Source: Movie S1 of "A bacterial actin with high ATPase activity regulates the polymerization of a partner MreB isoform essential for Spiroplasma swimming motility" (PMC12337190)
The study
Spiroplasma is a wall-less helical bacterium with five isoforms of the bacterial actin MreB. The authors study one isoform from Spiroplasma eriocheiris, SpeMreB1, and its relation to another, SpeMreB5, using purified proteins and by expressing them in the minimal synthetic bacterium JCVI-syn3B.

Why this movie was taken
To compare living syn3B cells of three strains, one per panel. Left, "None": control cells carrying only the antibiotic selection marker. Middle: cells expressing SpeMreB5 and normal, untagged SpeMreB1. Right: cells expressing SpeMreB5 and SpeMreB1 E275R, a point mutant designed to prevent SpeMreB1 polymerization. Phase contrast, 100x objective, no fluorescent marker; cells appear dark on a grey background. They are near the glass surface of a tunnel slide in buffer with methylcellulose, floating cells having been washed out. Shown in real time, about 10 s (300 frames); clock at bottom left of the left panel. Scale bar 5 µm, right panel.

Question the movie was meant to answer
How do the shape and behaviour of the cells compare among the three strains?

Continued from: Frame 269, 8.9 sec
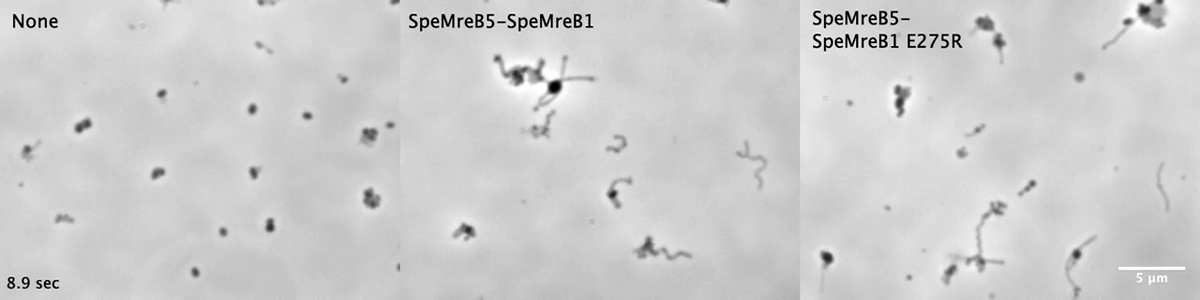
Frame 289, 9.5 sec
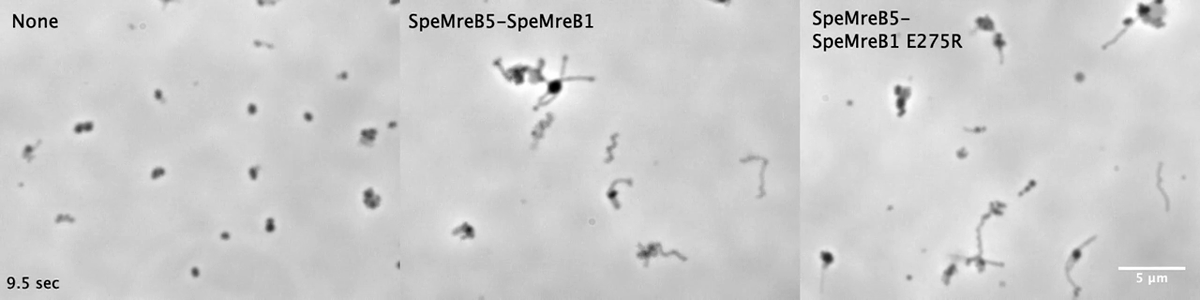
The zigzag cell with both normal MreBs finishes its switch in one direction and steps about a micrometre toward the curved cell, where the bend began. At 9.0 s the half nearer the curved cell has regained tight turns while the bend occupies the farther half, and by 9.1 s the whole body is a regular zigzag, which then only tilts slightly. A bend starting at the nearer end and leaving at the farther one, with turns re-forming behind it, fits a boundary between handednesses propagated by MreB filaments. The step is several times larger than its wandering at rest and repeats the match between starting end and direction.

The cluster near the large aggregate pulls its arm into a dense spot by 9.0 s, loops it out again, then by 9.4 to 9.5 s lies as an elongated row of small lobes, probably folded helix coming into line. The tailed bodies extend a wavy arm opposite the tail at 9.0 s, retract it within about 0.1 s and later bristle with short projections. The looped cell smooths, then bends to a sharp corner beside its junction.

The E275R curved cell keeps its shape and the short one pivots; controls only jiggle.

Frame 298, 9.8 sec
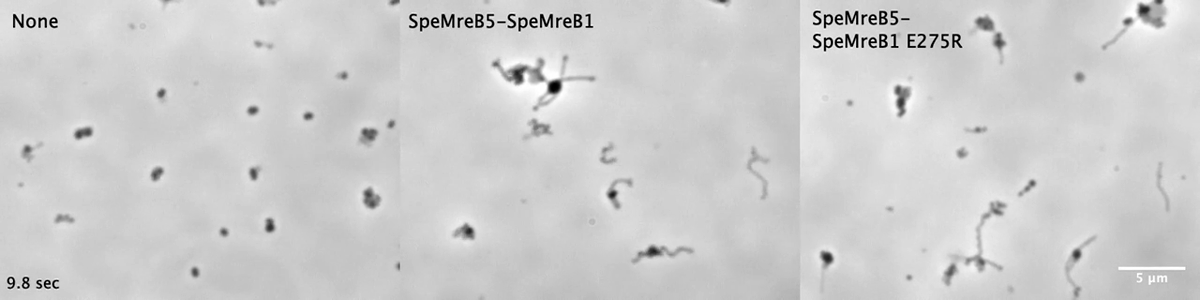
The zigzag cell with both normal MreBs is in another switch as the movie nears its end. Its regular helix-like shape gives way by 9.6 s, when the half nearer the curved cell hooks over. By 9.7 s the cell is a C, with small turns in the arm nearer the curved cell, and at 9.8 s it is still bent. It already lies more than half a micrometre closer to the curved cell, toward the end where the bend began, although a bent cell's position is hard to judge.

The tailed bodies line up by 9.7 s, and by 9.8 s a wavy arm extends opposite the tail. This recurrent arm again suggests helix folded within the mass. The looped cell's sharp corner relaxes into an S, while the row of lobes near the large aggregate folds into a branched knot.

The curved neighbour stays still and controls only jiggle. The loose arm of the branched E275R cell swings as a nearly straight rod. Over nearly 10 s, then, E275R spares elongation but not writhing, though many of its cells seem stuck to the glass. SpeMreB1 polymerization is probably needed for force, although the movie does not show filaments or protein levels.

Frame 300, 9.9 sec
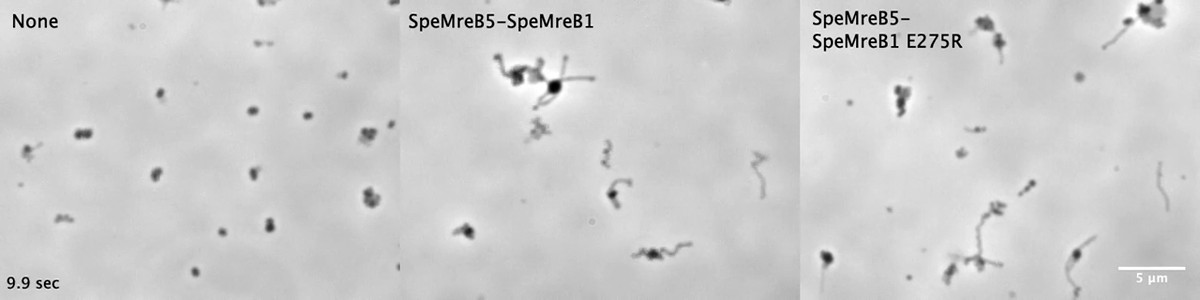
The zigzag cell with both normal MreBs recovers most of its helix-like shape almost at once. Its C opens into a nearly straight, unevenly turned body within one frame, about 0.03 s, and the next frame keeps that shape. Such a fast recovery suits a bend leaving the body or swinging through the viewing direction. I cannot tell which end it left by, but the whole cell now lies about 0.6 µm nearer the curved cell than before this switch, again toward the end where the bend began.

The looped cell's short arms swing round its junction and the bend beside it sharpens, while the rest of its body stays smooth, as local changes in membrane twist would produce. The branched knot near the large aggregate rearranges its lobes, and the tailed bodies keep their wavy arm as their tail re-bends.

The curved neighbour and E275R extensions hold their shapes, and controls barely move. The movie ends with E275R cells elongated but not writhing, so SpeMreB1 polymerization is probably needed for active bending rather than elongation, assuming the mutant protein is made normally and attachment to the glass does not hide movement.

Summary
Wall-less syn3B cells without MreB stay mostly round and only jiggle or turn; one free doublet drifts about 1.5 µm in 10 s without bending. With SpeMreB5 and normal SpeMreB1, many become thin and helix-like, and MreB filaments probably twist the membrane to drive rapid reshaping. One zigzag cell started or continued eleven bends, mostly lasting 0.3 to 0.6 s, with rests of up to about a second (5.6 to 6.6 s). In the clearest cycles (1.0 to 1.4, 5.1 to 5.6 and 8.7 to 9.1 s) the bend crossed the body at roughly 7 to 8 µm/s, sometimes with tight turns re-forming behind it, as expected of a boundary between helix handednesses. Handedness itself was not resolved. Six of these switches carried the cell about 0.5 to 1.0 µm, each toward the end where the bend began; the others moved it little in the image plane, one apparently turning back and two with the cell tilted. Starting ends came in runs (nearer the curved cell until 3.1 s, farther until 7.1 s, nearer again), so the cell made an excursion of about 2 µm and returned. A longer, branched cell folded and unfolded (3.7 to 4.3 s), and clustered bodies extended and withdrew wavy arms (8.1 to 8.4 s). E275R cells kept long extensions that pivoted or bowed passively, and many did not move at all.

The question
The movie answers the comparison of shape and behaviour clearly for the cells in view, but its mechanism only partly. Controls are mostly small and round, and jiggle. Cells with both normal MreBs are often helix-like and writhe: compare the zigzag, looped and clustered cells at 0.0, 3.1, 5.6, 8.1 and 9.9 s. E275R cells are elongated, mostly straight or gently curved with some kinks, and look nearly the same in those frames. Many move less than the jiggling controls, so they are probably stuck to the glass; the fairer tests are the short pivoting cell and the loose arm of the branched cell, and neither writhes. SpeMreB1 polymerization is therefore probably needed for active bending but not elongation. SpeMreB5 alone did not change syn3B shape in earlier work (PMC9710875), so the mutant SpeMreB1 probably still contributes to elongation, perhaps by binding SpeMreB5 filaments. The movie shows neither filaments nor protein levels, has no SpeMreB5-only strain, and samples few cells for 10 s; sustained swimming is not evident.

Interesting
1. Switches start at either end of the zigzag cell, in runs of three or four, and the steps follow the starting end. Spiroplasma swims mostly toward its tapered tip (PMC5289999) but sometimes reverses kink travel and swimming (PMC8432965). syn3B may lack the tip that favours one end. Moderately sure, from one cell. Faster imaging that resolves handedness, in many free cells, would test it, as would adding Spiroplasma tip proteins.

2. The looped cell has a lasting three-way junction, with bends often appearing beside it. Branching from incomplete division is known in a mycoplasma given Spiroplasma MreBs (PMC9663586), so filaments may disturb division here too, and a junction may act as an extra end. Sure of the junction, unsure of its origin, since two joined cells could look alike. Membrane dye with fast three-dimensional imaging would tell, and would also show whether the clustered bodies hold folded, active helix.

3. The curved cell stays still beside the active zigzag cell, moving even less than mobile controls. Attachment to the glass is the simplest cause, but little MreB, an unfavourable SpeMreB5:SpeMreB1 ratio or low ATP could also contribute. The same doubt applies to the still E275R cells. Non-adhesive glass, with both proteins and ATP measured in single cells, would discriminate.

